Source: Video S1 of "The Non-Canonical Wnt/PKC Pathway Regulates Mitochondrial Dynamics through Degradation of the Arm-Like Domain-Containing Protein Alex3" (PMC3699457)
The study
The authors use cultured human HEK293 cells to examine the mitochondrial protein Alex3, and test whether Wnt signalling and the kinase PKC have any influence on Alex3 and on the distribution and movement of mitochondria. They transfect cells with tagged proteins, treat some with drugs, and film living cells.

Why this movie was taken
It is the control recording for a set of four live-imaging conditions; the others express Alex3-GFP alone, Alex3-GFP with Wnt1, or both plus the PKC activator TPA. Here live HEK293T cells express mitochondria-targeted DsRed (MitDsRed, red), which labels the mitochondrial network; there is no Alex3-GFP, Wnt1 or TPA. Single panel, red channel only; nuclei and cell outlines are not labelled. Confocal microscope, 63x oil objective, 37°C and 5% CO2, about 24 h after transfection. Stacks of 5 images were taken every 6 s; the caption gives 7.5 min in total (75 frames). No clock or scale bar is printed in the frames shown.

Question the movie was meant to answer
How are mitochondria distributed in control cells, and how much, if at all, do they move or change over several minutes?

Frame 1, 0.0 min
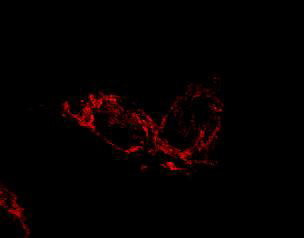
These HEK293T cells carry their mitochondria as a branched network wrapped around the cell body, made visible by MitDsRed, which is imported into the matrix and so reports where mitochondria are, not how active they are. In mammalian cells generally, kinesin and dynein haul mitochondria along microtubules through Miro/TRAK adaptors, while mitofusins and OPA1 fuse them and Drp1 divides them. Distribution therefore reflects a balance of transport, anchoring, fusion and fission. With no Alex3-GFP, Wnt1 or TPA, this recording sets the baseline for that balance.

At the start, two neighbouring cells probably account for the main network, with part of another at the edge of the field. Mitochondria ring two large unlabelled spaces, most likely nuclei, although neither nuclei nor cell borders are marked. The network is uneven: dense masses gather at one end of the first cell and where the two cells appear to meet, while a slender, beaded strand follows the margin of the first cell's dark space and finer strands reach outward. So mitochondria are not collapsed into a single perinuclear clump. In the dense masses, individual mitochondria cannot be resolved, so touching and fused ones look alike. One frame cannot show movement; the thin strands and isolated pieces should reveal it best.

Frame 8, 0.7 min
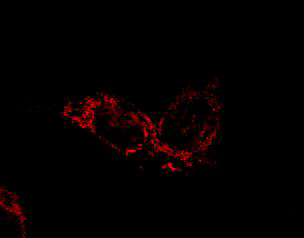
The mitochondria are remodelling locally while the cells keep their overall distribution: over these 40 s both perinuclear rings and the dense mass where the cells meet stay in place. The clearest change is at the outer tip of the first cell, where a compact knob on a single strand spreads over successive frames into a more open, looped cluster. Short-range sliding or bending of tubules along microtubules could do this, perhaps with new fusions, but touching and fused tubules still cannot be told apart. The thin strand trailing from the edge cell also swings slightly sideways and straightens by about 0.4 min, which could be mitochondrial movement or a small movement of the cell.

The slender strand along the first cell's dark space fades, and a gap opens between it and the thick segment at its end. Fission is possible, but the small isolated piece and the outward strands, including a thin one beneath the neighbour, dim too, so focus drift or bleaching may explain it. No mitochondrion makes a clear long-distance run, so the baseline so far is local motion within a stable layout.

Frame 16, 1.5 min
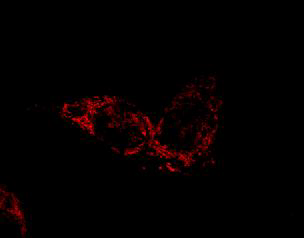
The mitochondria keep shifting over short distances while both perinuclear rings hold their place. Along the first cell's dark space, the thick segment changes from a kinked rod into a smooth arc reaching toward the cell contact by about 1.2 min, consistent with a tubule straightening or being drawn along a microtubule. Fusion with mitochondria near the contact is possible but unresolved.

The slender strand beside it loses its link to the dense mass step by step, leaving a short separate piece. That piece stays visible as the rest fades, so bleaching alone is an unlikely explanation; fission, retraction or tilting out of focus all remain possible. Beneath the neighbouring cell, a small punctum becomes separate from the bright peripheral cluster from about 1.0 min and stays close by, perhaps a fission product.

Where the cells meet, the neighbour's marginal strand thickens next to the first cell's, but without membrane labels this only shows proximity. Still no mitochondrion makes a clear long run.

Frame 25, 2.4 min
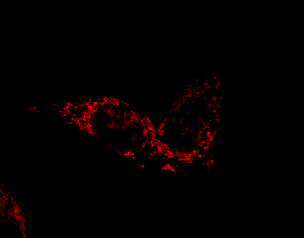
Mitochondria at the cell margins change their connections within tens of seconds, while the perinuclear networks stay put. Along the first cell's dark space, the short separate piece and the thick segment draw together until they look continuous at about 2.0 min. The arc's link to the contact then thins, leaving a compact, bright body by 2.4 min. Meeting of two tubules, then retraction or fission at the other end, would explain this order; in HeLa cells, fusion followed by fission within a minute has been filmed (PMC3359327). A tubule tilting through focus could mimic it.

Beneath the neighbouring cell, the nearby punctum is taken back into the peripheral cluster by about 2.0 min, and the cluster then compacts. This weakens my earlier suggestion of lasting fission: the punctum may have been only briefly separate, or linked by a tubule too thin to see. A more distant punctum stays isolated and barely moves, perhaps tethered.

Well ahead of the first cell's tip, an isolated mitochondrial punctum brightens in place from about 1.6 min, probably inside a thin process. Because it is not seen travelling out from the tip cluster, local gathering or a rise into focus fits better than arrival by transport.

The baseline therefore includes reversible local contacts, still with no clear long-distance run.

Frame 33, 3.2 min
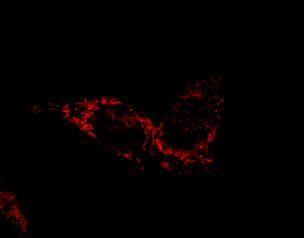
The neighbouring cell rearranges its mitochondria within the ring without breaking it up. On the side away from the first cell, an open mesh closes by about 2.7 min into a narrower band, which suggests that tubules slide together or bend. Where the cells meet, the gap between the neighbour's marginal strand and the main mass narrows and looks bridged by about 2.8 min. The two may belong to different cells, so this shows apposition, not fusion. Just below, mitochondria resolve into thin, roughly parallel strands by 2.9 to 3.1 min, consistent with alignment along microtubules, though a focus change could also reveal them.

The first cell begins to send faint strands outward from its tip cluster at about 3.0 min, toward the isolated punctum ahead, which stays where it is. Along its lower margin, the marginal segment shrinks as a small fragment appears between it and the distant punctum from about 2.8 min. The fragment may have split off or risen into focus.

The peripheral cluster beneath the neighbour keeps compacting into a rounded body and dims, while the edge cell's tapered strand shortens, by retraction or by leaving focus. The baseline remains local remodelling, with no clear long run.

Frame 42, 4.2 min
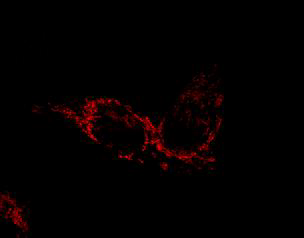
The first cell extends mitochondria outward from its tip while the cluster behind them slims. The faint strands that left the tip at about 3.0 min lengthen and persist to 4.2 min, roughly halving the gap to the isolated punctum ahead, which hardly moves. The broad, looped cluster meanwhile gives way, mostly after 3.6 min, to a tapered strand, and mitochondria behind it pack slightly more densely. In other mammalian cells, the kinesin KIF5B draws thin mitochondrial tubules out along microtubules (PMC7478960), and such pulling would fit here. Lengthening of a thin cell process, or a shift in focus, could also contribute.

On the lower margin, the compact segment lengthens into a short rod, forked by 4.2 min. The small fragment comes into line with it by 3.4 min, nearly joins it around 3.9 min, then stands apart again: another brief approach, without proof of fusion. The distant punctum fades by about 3.6 min, so it either moved in or left focus, which weakens my suggestion that it was tethered.

The neighbour's far-side mitochondria form a longer curved strand from about 3.5 min, and its lower band narrows, consistent with tubules aligning along the cell margin. The lower half of its dark space empties while faint mitochondria gather over the upper half. Both perinuclear rings persist, and no long run is evident.

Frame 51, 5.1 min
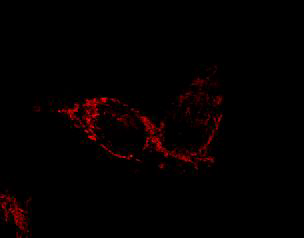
The first cell restores a slender mitochondrial strand along the lower margin of its dark space. The forked end of the rod barely moves, while its other end tapers toward the dense mass from about 4.5 min. By 4.7 min a faint thread nearly spans the gap, and by 5.1 min it is bright and almost continuous. A motor drawing out a thin tubule along a microtubule, or fusion with small pieces along that path, would fit. Because much of the thread appears at once, a tubule returning to focus is just as plausible. Its return makes lasting fission a less likely reason for the earlier loss of this strand.

At the tip, the extended strand draws back, mostly between 4.4 and 4.7 min, and the cluster behind it widens again. The punctum ahead stays behind, so the extension was short-lived and the two were probably not firmly joined.

The neighbour's far-side mitochondria draw into a thinner, straighter strand by about 4.8 min, and its peripheral cluster shrinks and dims. The edge cell gains about a quarter more MitDsRed signal, and a curved strand appears on its outer side from about 4.5 min. Mitochondria moving in from outside the field, or a focus change, could explain this. Both perinuclear rings persist, still with no clear long run.

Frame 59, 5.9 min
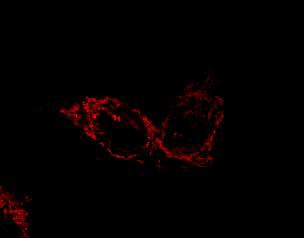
The two cells now show their perinuclear mitochondria as more clearly outlined rings. In the neighbour, the diffuse upper patches resolve into an arc by 5.9 min while signal over the middle of the ring weakens; a small mitochondrial piece appears in the lower half from about 5.7 min, so the ring is not simply clearing. Tubules may be aligning around the probable nucleus, but because the first cell sharpens too, a small focus shift probably contributes. At the neighbour's lower far corner, thin strands bow out into a loop by about 5.7 min, as bending tubules would.

Where the cells meet, the crossed mass loosens from about 5.6 min into two bands with a narrow gap. Such easy separation supports apposition rather than fusion there.

In the first cell, faint mitochondria over the dark space gather into a bright, beaded body by 5.5 min, which a thin strand seems to link to the dense mass by 5.9 min. The outermost strand finishes shortening into the tip cluster, consistent with retraction. The isolated punctum ahead creeps slightly inward but fades by about 5.8 min without reaching the cluster, so it more likely left focus than rejoined. The restored lower strand persists, although its link to the dense mass opens, closes and thins again. The neighbour's rounded peripheral body becomes a faint short rod. There is still no clear long run.

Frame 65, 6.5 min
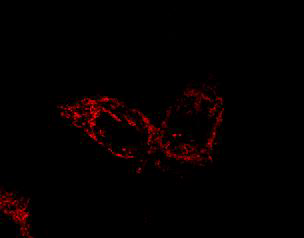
Both cells now show more mitochondria over parts of their probable nuclei, while the perinuclear rings hold. In the first cell, the beaded body straightens into a smooth rod rooted in the dense mass by about 6.3 min. A faint neighbouring patch sharpens into a second segment, nearly in line with it, by 6.4 to 6.5 min. Tubules aligning along microtubules would fit, but small pieces also appear inside the first cell's ring from about 6.2 min, so a shared focus shift probably contributes.

The neighbour fills the lower part of its dark space: the piece seen there earlier brightens into a short rod, and the thin lower band broadens upward into a mesh, while the middle of the ring goes on clearing. The clear space thus shifts upward rather than closing, which could mean tubules spreading over the nucleus, a moving nucleus or a changed focal plane.

The first cell's restored lower strand shortens at its contact-facing end, and the fragment beyond it fades. A punctum appears farther out by 6.3 min and brightens; the fragment may have moved there, but no continuous track shows this. The tip cluster spreads into a looser mesh. Where the cells meet, the two bands close up again, another reversible apposition.

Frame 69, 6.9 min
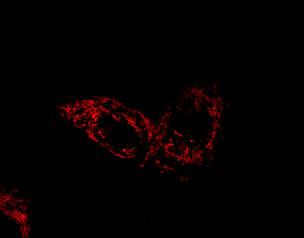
The first cell both breaks and extends mitochondrial tubules over its probable nucleus. The rod rooted in the dense mass thins and beads at 6.7 min, and its outer part stands apart by 6.8 min and stays so at 6.9 min. This stepwise order suits Drp1-driven fission better than earlier losses did, though tilting out of focus remains possible. The second segment meanwhile grows a tapered tail toward the cell contact, as if a motor were drawing it along a microtubule.

Below, the outlying punctum proves to be the tip of a thin, curved tubule reaching from the contact region, clear by 6.7 min. This weakens my suggestion that it was the displaced fragment. By 6.9 min the tip sits slightly closer in, consistent with modest retraction. Small pieces above the restored lower strand merge into a second, parallel strand.

The neighbour's lower mitochondria briefly form a loop, which opens by 6.9 min, while small pieces appear beneath it, some possibly by refocusing. Both rings persist, still with no clear long run.

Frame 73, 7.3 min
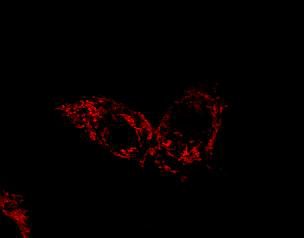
The first cell keeps extending one mitochondrial tubule over its probable nucleus while losing its neighbour. The second segment's tail lengthens along the contact-facing edge of the dark space, and by 7.3 min thin strands run from it, apparently forked. This stepwise growth fits a motor drawing out a tubule along a microtubule. The piece that broke from the rod shrinks and dims from about 7.1 min, leaving a faint patch near the segment's other end. It may have joined the segment or left focus, so the suspected fission has no traceable product.

Along the lower margin, the two parallel strands bunch into a short cluster and their link to the dense mass fades again. The tip cluster grows a short, pointed strand outward again from about 7.0 min.

The neighbour's opened loop gives way to a compact knob and a separate dense cluster, suggesting tubules gathering locally, and this denser mesh still covers the lower part of its dark space. From about 6.9 min a short mitochondrial arm also projects outward from its upper far corner.

Both rings survive to nearly the end of the recording, although the neighbour's lower arc is now broad and clumped. The control baseline is thus a persistent perinuclear layout with constant, often reversible local remodelling and no clear long run.

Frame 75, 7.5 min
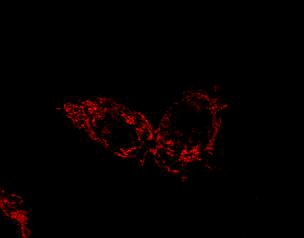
The first cell ends the recording still reshaping its mitochondria while both perinuclear rings hold. Over its probable nucleus, the second segment shortens into a compact body, and the fine forked strands, still present at 7.4 min, are mostly gone by 7.5 min. The tail's extension was therefore short-lived: either the tubule retracted or its thin end left focus, which weakens my case for sustained motor-driven growth.

On the opposite side of the dark space, a separate knob and faint pieces give way to a nearly continuous marginal strand by 7.5 min. Tubules may have aligned or joined end to end, but this late, one-step change could also be refocusing. The lower cluster opens into a forked rod with an arm toward the contact.

Beneath the neighbour, scattered patches resolve into a thin curved strand. Control mitochondria thus remain locally restless for 7.5 min, without wholesale redistribution, collapse or a clear long run, giving a reference for the other conditions.

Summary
HEK293T cells hold most mitochondria in a network around the probable nucleus while the network's parts keep shifting. In mammalian cells generally, microtubule motors, anchoring, fusion and fission set this balance; MitDsRed reports only mitochondrial position and shape. Two neighbouring cells kept their perinuclear rings from 0.0 to 7.5 min, and the edge cell kept its dense mass while its signal rose after about 4.2 min. Within this layout, the first cell's tip cluster opened by 0.7 min, sent strands outward from 3.0 min as it slimmed to about 4.2 min, drew them back by about 5 min and spread into a mesh by 6.5 min. Its lower marginal strand was largely lost by 2.4 min and returned by 5.1 min. Over its dark space, a rod formed by 6.3 min and seemed to break by 6.8 min, while a second segment grew a tail, then compacted by 7.5 min. The neighbour's far-side mitochondria went from open mesh to a slender strand by 4.8 min, and its lower arc broadened over the lower part of its dark space from about 5.7 min. Tubule sliding, bending, fusion and fission could all contribute, but focus changes can mimic most of these events.

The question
The movie answers partly. Distribution is clear for these few cells: mitochondria form perinuclear rings with denser masses toward the tip and the cell contact, plus thin marginal strands (0.0, 2.4 and 7.5 min). They change locally within tens of seconds, often reversibly. After alignment, the image correlation of each of the two main networks with itself is about 0.95 after 6 s, 0.8 after 1 min and 0.5 to 0.65 after 7.4 min, so the pattern loosens gradually but is not replaced. I saw no clear long-distance run and no collapse; the largest shift was the neighbour's lower arc. Amount and mechanism remain uncertain: dense masses hide individual mitochondria, fast movements could be missed at 6 s intervals, compression hides faint tubules, and focus or cell shape may shift. This movie alone cannot show any effect of Alex3, Wnt1 or TPA.

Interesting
1. The first cell's tip strand extends toward an isolated punctum and withdraws without visibly joining it (3.0, 4.2 and 5.1 min), and its lower strand reappears along nearly its old path (0.0, 2.4 and 5.1 min). Persistent microtubule tracks might guide tubules out and back, as in KIF5B-driven tubulation known from other cells (PMC7478960). Confidence is moderate for the tip, low for the lower strand, because refocusing fits too. Co-imaging labelled tubulin in deeper stacks, with and without nocodazole, would test it.

2. The neighbour's far-side mitochondria become a long strand that largely persists (2.4, 5.1, 6.5 and 7.5 min), while its clear space shifts upward as the lower arc thickens (5.1, 6.5 and 7.3 min). Microtubule alignment, nuclear movement, a change in cell shape or a changed focal plane could explain this. I am fairly sure of the change, unsure of the cause. A nuclear dye, a membrane marker and labelled tubulin would separate them.

3. The first cell's tubules over its probable nucleus seem to break and extend within a minute (6.5 to 7.3 min), then compact by 7.5 min. This could reflect fission and short-lived pulling. Confidence is low. Matrix photoactivation would test continuity; labelled Drp1 and Drp1 knockdown would test fission; a nuclear dye would confirm location.

